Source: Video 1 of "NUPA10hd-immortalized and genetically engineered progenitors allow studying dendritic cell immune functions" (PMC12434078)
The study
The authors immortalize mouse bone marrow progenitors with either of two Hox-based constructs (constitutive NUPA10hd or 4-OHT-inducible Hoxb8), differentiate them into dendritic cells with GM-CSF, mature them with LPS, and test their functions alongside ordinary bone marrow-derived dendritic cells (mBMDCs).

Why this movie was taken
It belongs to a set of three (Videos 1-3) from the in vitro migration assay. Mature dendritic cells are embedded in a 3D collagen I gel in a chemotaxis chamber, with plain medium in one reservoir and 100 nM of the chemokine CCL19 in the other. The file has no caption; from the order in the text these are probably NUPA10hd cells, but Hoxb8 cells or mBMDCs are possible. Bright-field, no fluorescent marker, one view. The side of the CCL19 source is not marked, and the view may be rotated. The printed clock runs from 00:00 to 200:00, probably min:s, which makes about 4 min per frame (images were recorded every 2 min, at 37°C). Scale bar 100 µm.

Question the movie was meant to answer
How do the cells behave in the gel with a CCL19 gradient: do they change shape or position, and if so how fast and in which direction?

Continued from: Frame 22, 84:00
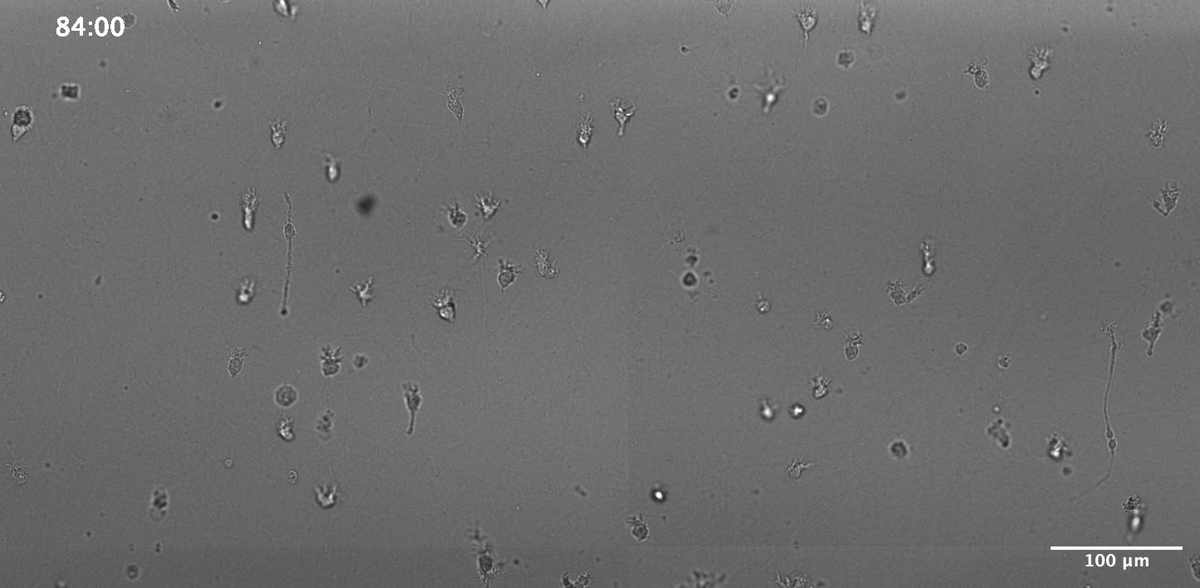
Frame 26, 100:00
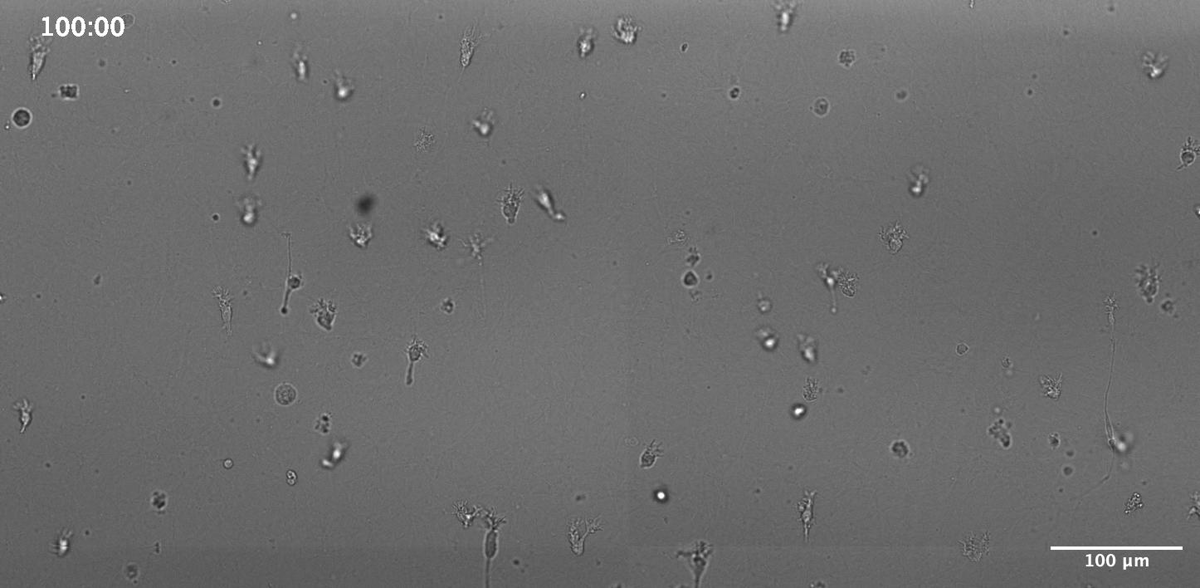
The bead-tailed dendritic cell keeps moving backward: its front collapses by about 30 µm in the first 4 min, and its body slides roughly 40 µm toward the still-fixed bead, leaving a thin strand ahead. Probably the front lost its hold while the rear stayed anchored, so contraction drew the body to the stronger attachment. The thin strand still ends in a small fixed knob, so the failed front was not wholly detached.

Elsewhere, rear release works as before. One cell holds its tail for 12 min, then withdraws about 35 µm within 4 min; a hook-tailed cell pulls in about 30 µm similarly fast. Another cell opens into a Y with a follower at its base, then gathers into one compact cell and separates from it.

Compact cells keep their shared heading at about 2-4 µm/min, passing the immobile star-shaped body. The far strand remains anchored as its front gains about 20 µm, stretching it further; the bright body now beside it is a separate cell arriving at another depth.

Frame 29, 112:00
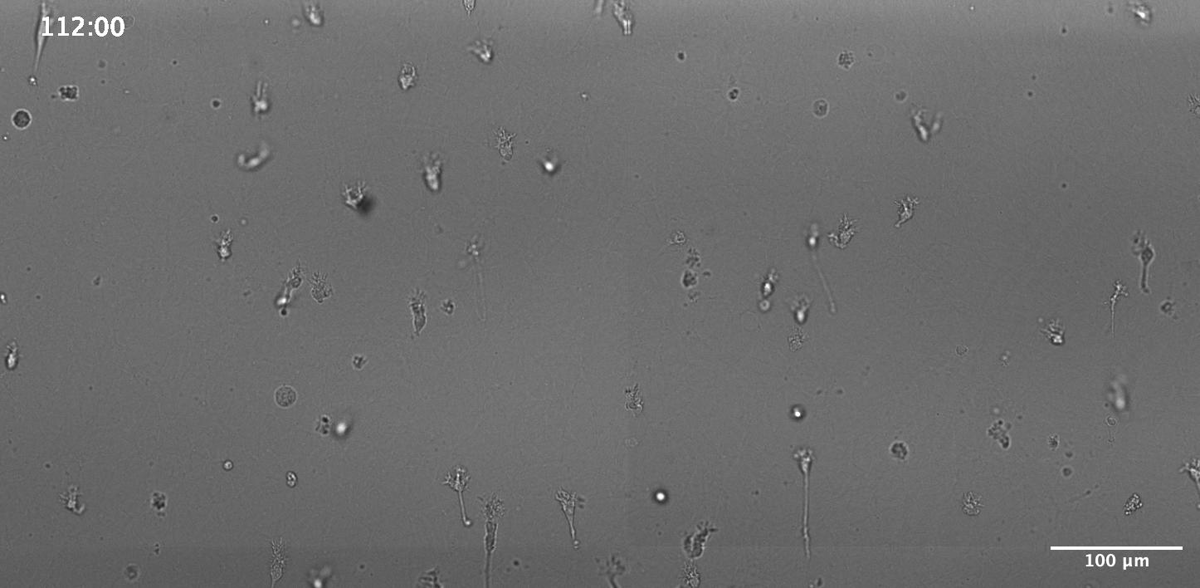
A dendritic cell is torn apart in this interval. The far strand, stretched beyond 130 µm, snaps within 4 min: its front keeps only a short tail and hardly advances, while its rear swelling and old tail remain in place as separate pieces. Tension between an advancing front and an anchored rear probably broke it. In other work, dendritic cells with faulty microtubule or RhoA control entangle and rupture in complex gels (PMC7265309). The immobile star-shaped body also loses its spikes and breaks into rounded blobs, as a dying cell or torn-off arm would.

The bead-tailed cell fares better. It stops sliding backward, loses the thin strand ahead within about 4-8 min, then forms a short ruffled front in its original heading while the bead stays fixed. The slide was therefore probably mechanical recoil rather than turning. A blurred cell later overlaps its tail, apparently at another depth.

Tails are also being made. Two fronts gain about 30-35 µm over nearly fixed rears, one as its formerly overlapping neighbour pulls away compact. Compact cells cover roughly 20-50 µm (1.7-4 µm/min), keeping the shared heading.

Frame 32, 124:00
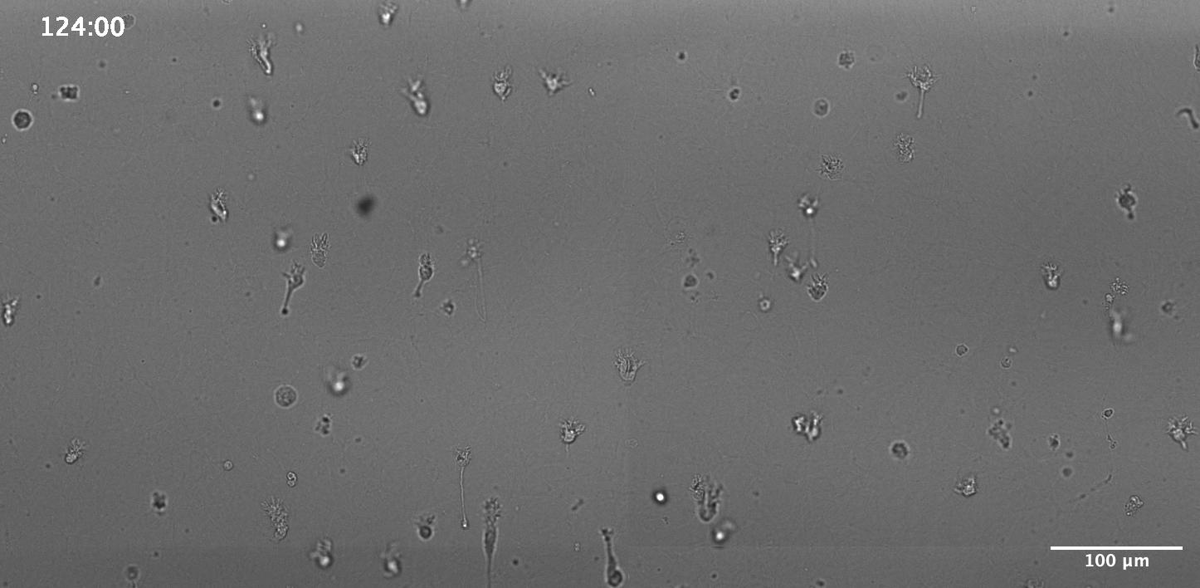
The dendritic cells keep their heading, with compact cells covering about 28-65 µm (2.3-5.4 µm/min), so the response shows no fading two hours in. The cell on the far strand, however, does not survive being torn: its front stops, loses its ruffles and breaks into a cluster of granules by 120-124 min, while its left-behind swelling rounds up. The bead-tailed cell keeps its rebuilt front yet gains almost nothing over its fixed bead, so polarity alone does not produce movement. The blurred cell overlapping it travels about 45 µm past, confirming that they are separate.

Rear release is again mostly abrupt, probably through myosin II contraction. One tailed cell retracts roughly 50 µm within the first 4 min, while another holds its slanted tail for 8 min before shortening it by about 35 µm. A cell crossing the leading edge pulls out a long tail and leaves its tip bead behind. Another front instead gains about 15 µm over a fixed rear.

A V-shaped cell near the leading edge becomes one front with a tail. One released cell reaches a stationary round body, which shifts a few micrometres and changes appearance, as if dragged by the migrant's grip on the gel.

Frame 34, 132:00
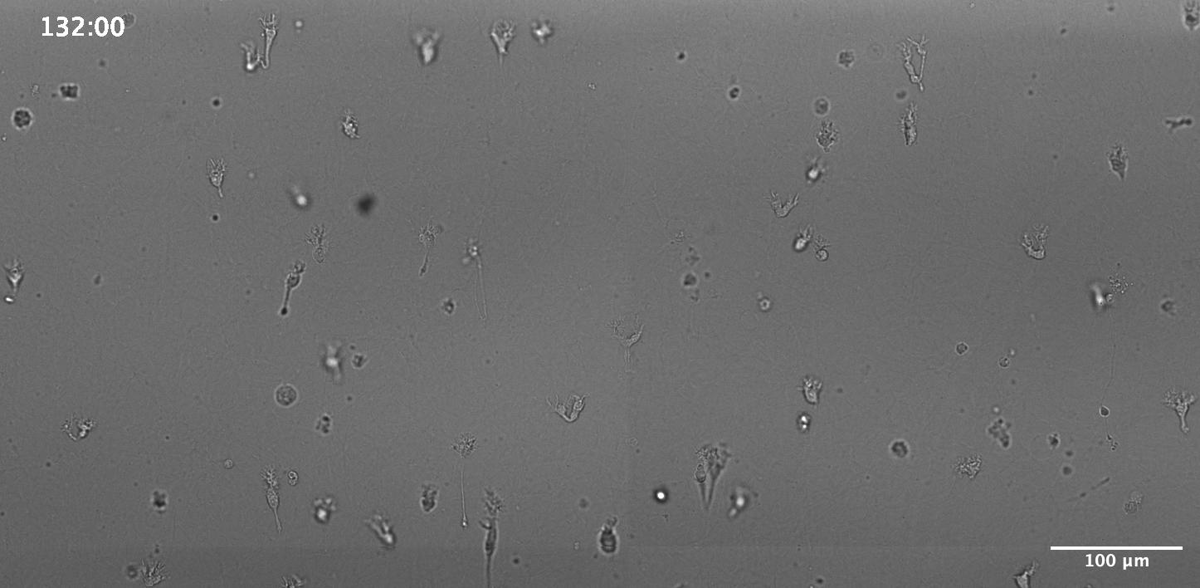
The dendritic cells keep their shared heading, with compact cells covering about 15-44 µm (2-5.5 µm/min), and forking dominates this interval. A mid-field cell widens into a U within 4 min, then folds its arms into a V while its bend barely advances. A fan-fronted neighbour becomes a Y on a short stalk, and a tailed cell near the leading edge splits into two long arms as its base moves up. Actin fronts are probably testing neighbouring pores again.

The bead-tailed cell resumes slow progress: its front briefly forks, reunites and gains roughly 10 µm over the fixed bead, thinning the strand. Near the trailing edge, a swollen cell body jumps about 30 µm toward its nearly stationary front within 4 min, perhaps a nucleus clearing a tight pore under rear contraction.

Two tapered cells lie side by side near the trailing edge, their tails converging so that together they resemble one forked cell. Another cell moves about 30 µm away from a bright stationary body.

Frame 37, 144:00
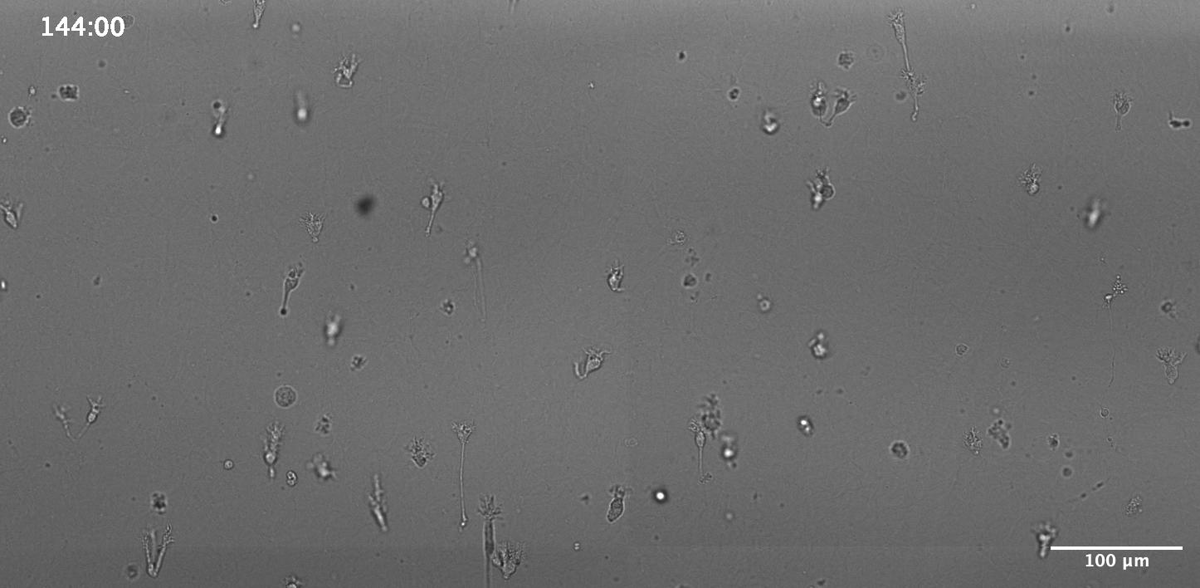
The dendritic cells keep their shared heading, and several forks now resolve within one or two frames. The mid-field V-shaped cell empties one arm into a knob within 4 min, becomes a single-front cell by 8 min, then advances and bends into a hook again. Its Y-shaped neighbour draws in its stalk and extra arm and travels about 40 µm. The two-armed cell near the leading edge becomes one stretched front, with a follower reaching its tail. A lower cell instead still spreads two ruffled arms over a fixed bend without advancing, unless it is two cells. Forking therefore costs some cells only a few minutes, probably because contraction quickly empties the losing arm.

The paired tapered cells are confirmed as two: the darker one loses over 50 µm of tail within about 4 min and pulls ahead, while the other stays stretched.

The bead-tailed front gains about 12 µm, its bead still fixed. Compact cells cover about 26-64 µm (2.2-5.3 µm/min), so the response is not fading.

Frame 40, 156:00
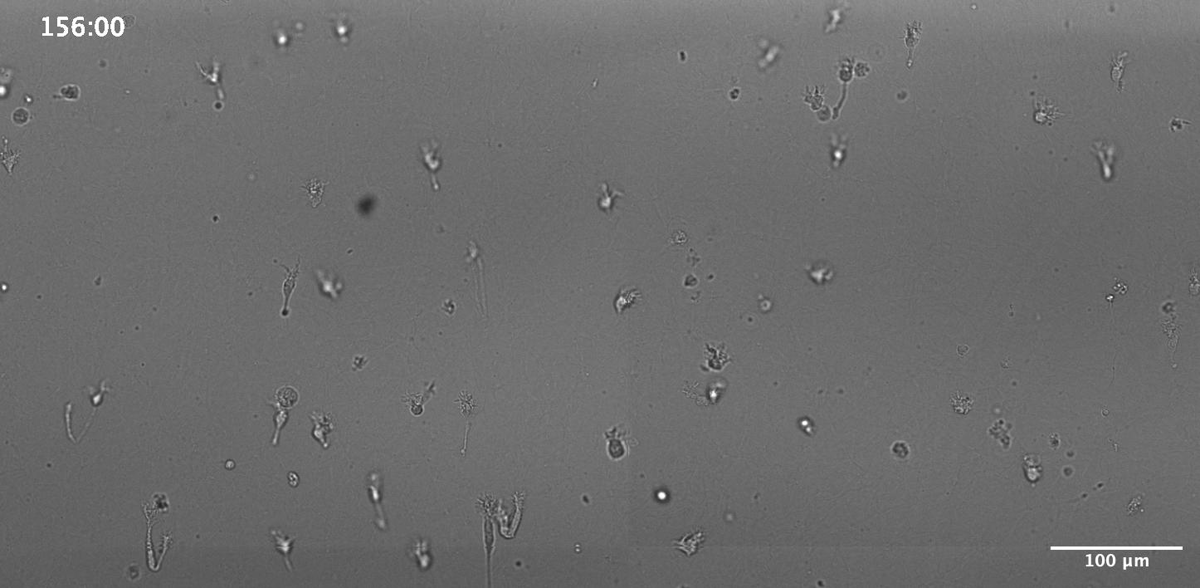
The dendritic cells keep their shared heading, with compact cells covering about 30-63 µm (2.5-5.3 µm/min), and tail release again sets several free. One cell holds a roughly 75 µm tail for 4 min, then shortens it from behind by about 25 µm in each of the next two frames while its front gains only about 20 µm. Rear contraction, probably by myosin II, seems to work against collagen drag. A cell with a dark bead at its tail tip remains anchored.

The hooked cell straightens within 4 min and travels about 55 µm, so bending did not cost it much. The lower cell with two arms now shows one continuous bend, favouring a single cell: one arm extends as the other shortens slightly. In another V, one tip loses its ruffles while the opposite front advances, suggesting actin growth concentrating in one arm.

Near the leading edge, a stationary round cell shifts about 10 µm as a migrating cell reaches it, probably pushed aside.

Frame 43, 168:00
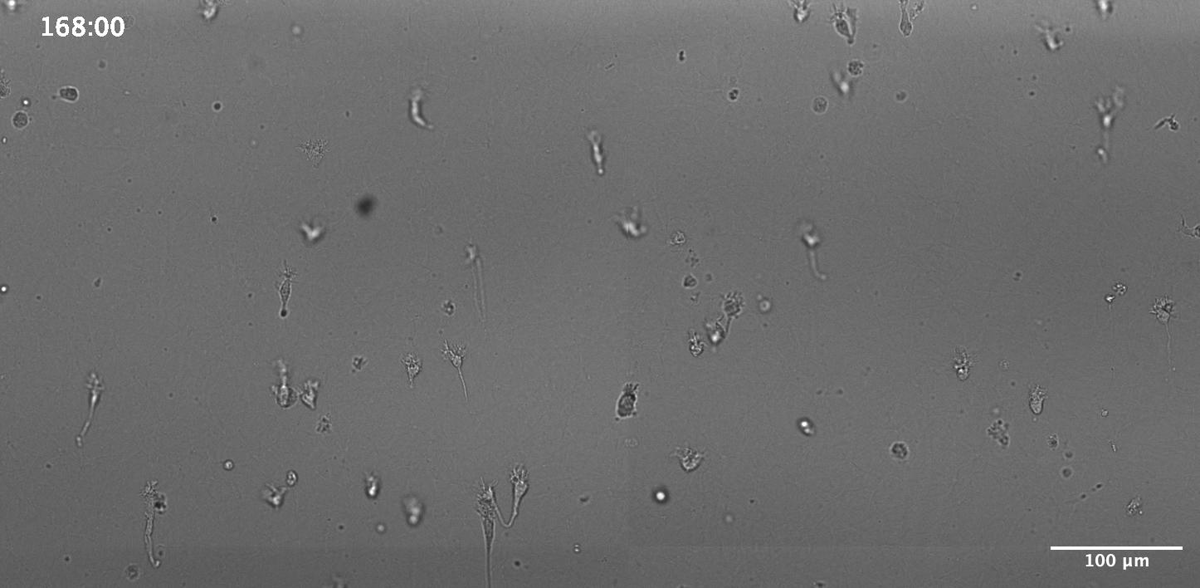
The dendritic cells keep their shared heading, and three bent cells show that a contest between fronts can end in different ways. The two along the trailing side, at one end of the field, each lose the shorter arm within about 8 min and become one front on a tail, with little advance. Contraction is probably emptying the losing arm into the winner. The third, beside a long-tailed cell, instead grows ruffled fronts on both arms, thinning the strand around an almost fixed bend. By the end its body bulges in one arm, which gains about 20 µm, perhaps because its contents are shifting there.

Tail release and tail making can alternate in one cell: a mid-field cell withdraws about 30 µm of tail within 4 min, then its front gains about 20 µm over a slow rear, keeping a new tail stretched. Two others draw out tails from compact bodies.

The bead-tailed cell and a pale, long-tailed cell stay anchored. Compact cells cover about 27-65 µm (2.3-5.4 µm/min), so the response persists.

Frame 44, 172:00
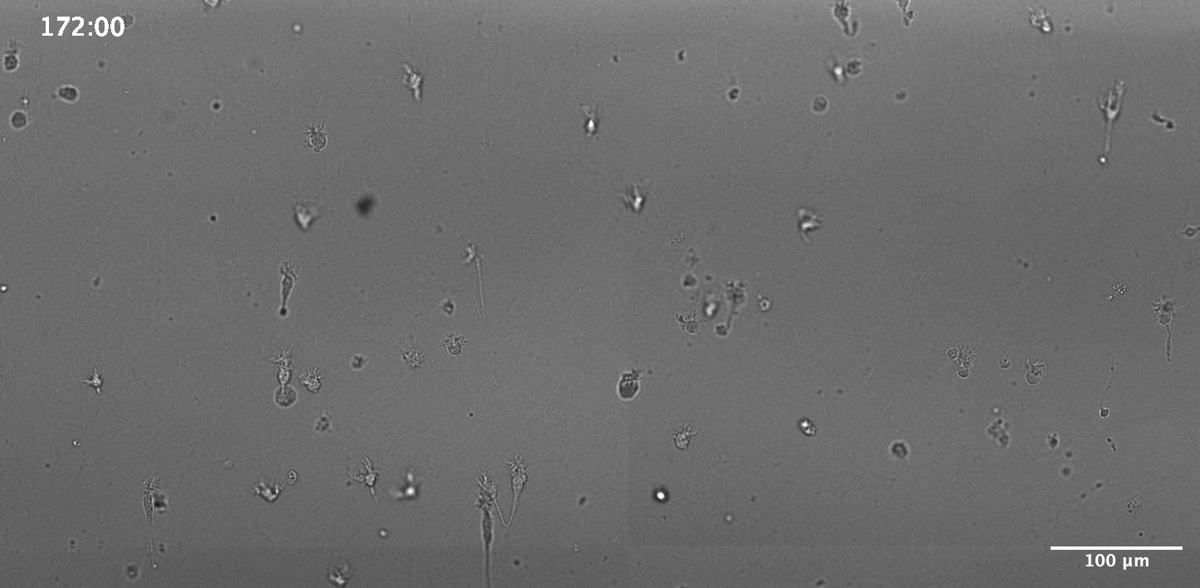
Rear release dominates this interval: at least four dendritic cells change from tailed to compact within 4 min while their fronts gain little. One withdraws roughly 40-45 µm, a mid-field cell about 35 µm, and a blurred, hook-tailed cell about 30 µm. Such near-simultaneous collapse needs no common trigger; contraction, probably by myosin II, could be beating local collagen snags independently. A small dot stays near the first cell's old tail end, perhaps a fragment left behind.

In the mid-field cluster, a bright cell advances about 20 µm beside a tailed neighbour and uncovers a round swelling at that tail's base. This may be the neighbour's rear or a separate round cell. Its front hardly moves, whereas a nearby compact cell broadens into a fan and gains about 15 µm.

The V still has no winner: its clearer arm extends about 8 µm over a fixed bend. Bead-tailed and pale long-tailed cells stay anchored. Compact cells cover about 14-21 µm (3.5-5 µm/min), keeping the shared heading.

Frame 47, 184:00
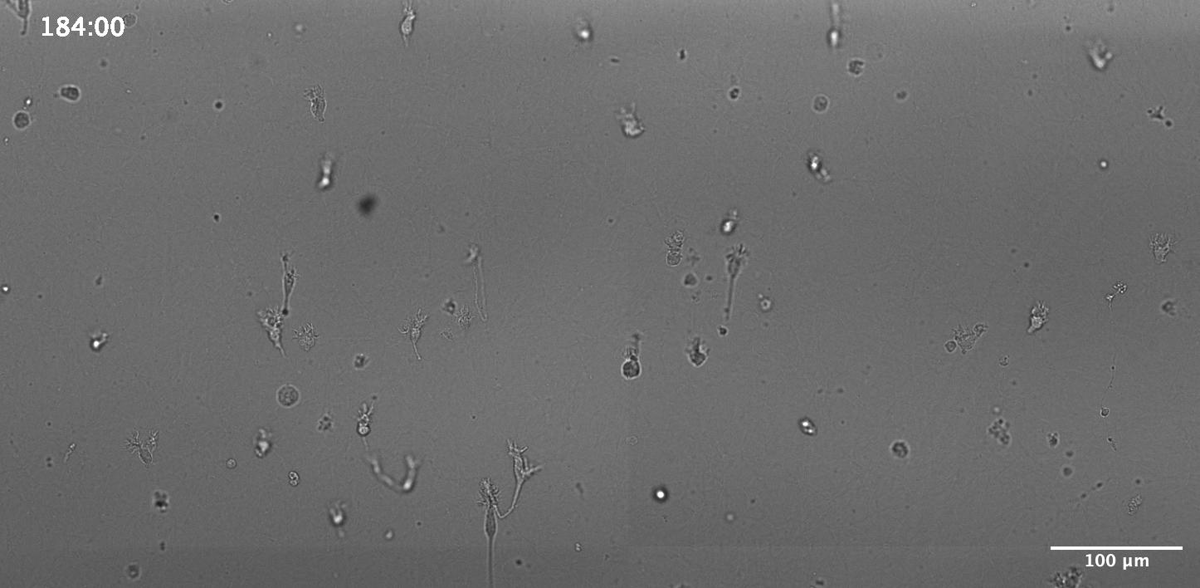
The dendritic cells keep their shared heading, and the mid-field swelling now looks like its tailed cell's rear. It shrinks to a small bead as the tail thins and the front gains about 25 µm, consistent with cell contents being drawn forward, probably by contraction, while the tip stays snagged.

Other rears let go. A cell near the leading edge sheds about 40 µm of tail within 4 min and moves on, leaving its tip bead in place. Nothing stood there before the cell arrived, so the bead is probably a shed piece of its rear. Another cell pulls free of a stationary round body without moving it.

Forking resumes: a blurred cell near the trailing side, bent at 172:00, opens into a wide U within 8 min, and the V's clearer arm splits at its front, so a cell already holding two arms can branch again. A large, round-bodied cell instead advances only about 12 µm beneath a lengthening front, perhaps limited by pore size.

Compact cells cover about 27-69 µm (2.3-5.8 µm/min), showing no fading after three hours.

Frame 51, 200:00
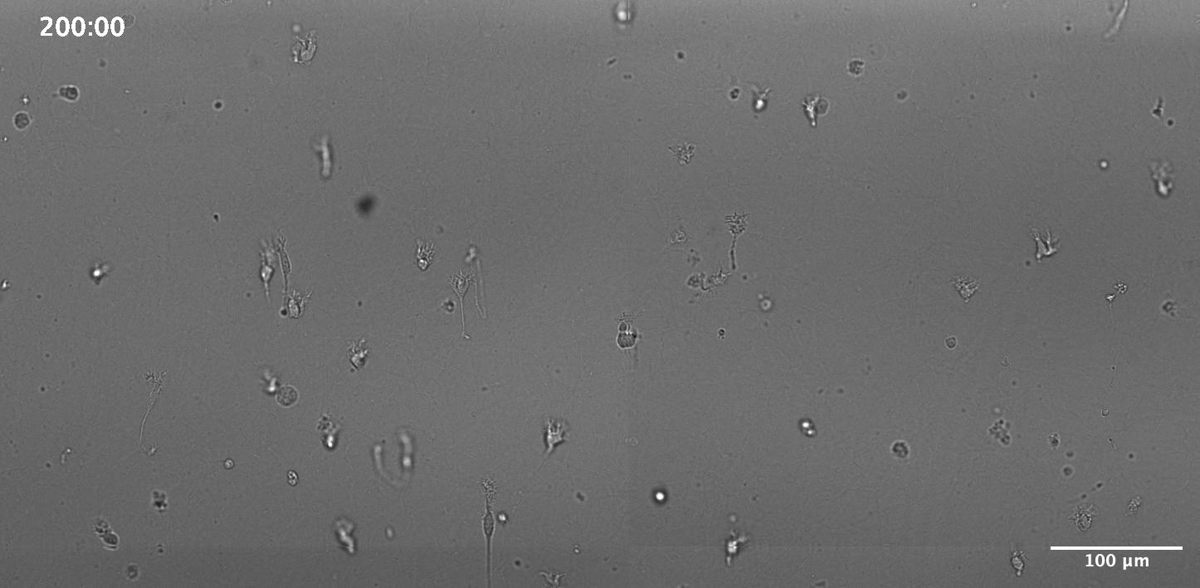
The dendritic cells keep their shared heading to the end, with compact cells covering about 50-93 µm (3-5.8 µm/min) and others still entering from the trailing edge. The response lasts over three hours, as expected if the CCL19 gradient persists and CCR7 stays responsive.

The V beside the long-tailed cell finally becomes one front: it frees its base between 192 and 196 min, probably by myosin II contraction, then moves off compactly. The mid-field tailed cell withdraws about 35 µm in the last 4 min, leaving behind the bead that had formed at its rear; nothing stood there before this cell arrived, so it is probably a shed piece. A forked cell instead stretches its front about 45 µm over a nearly fixed rear, while the blurred U folds its arms parallel without choosing.

The large round-bodied cell advances, then stalls behind a narrow waist, perhaps with its nucleus at a tight pore. Another cell reaches a stationary body and spreads sideways, perhaps seeking a way round.

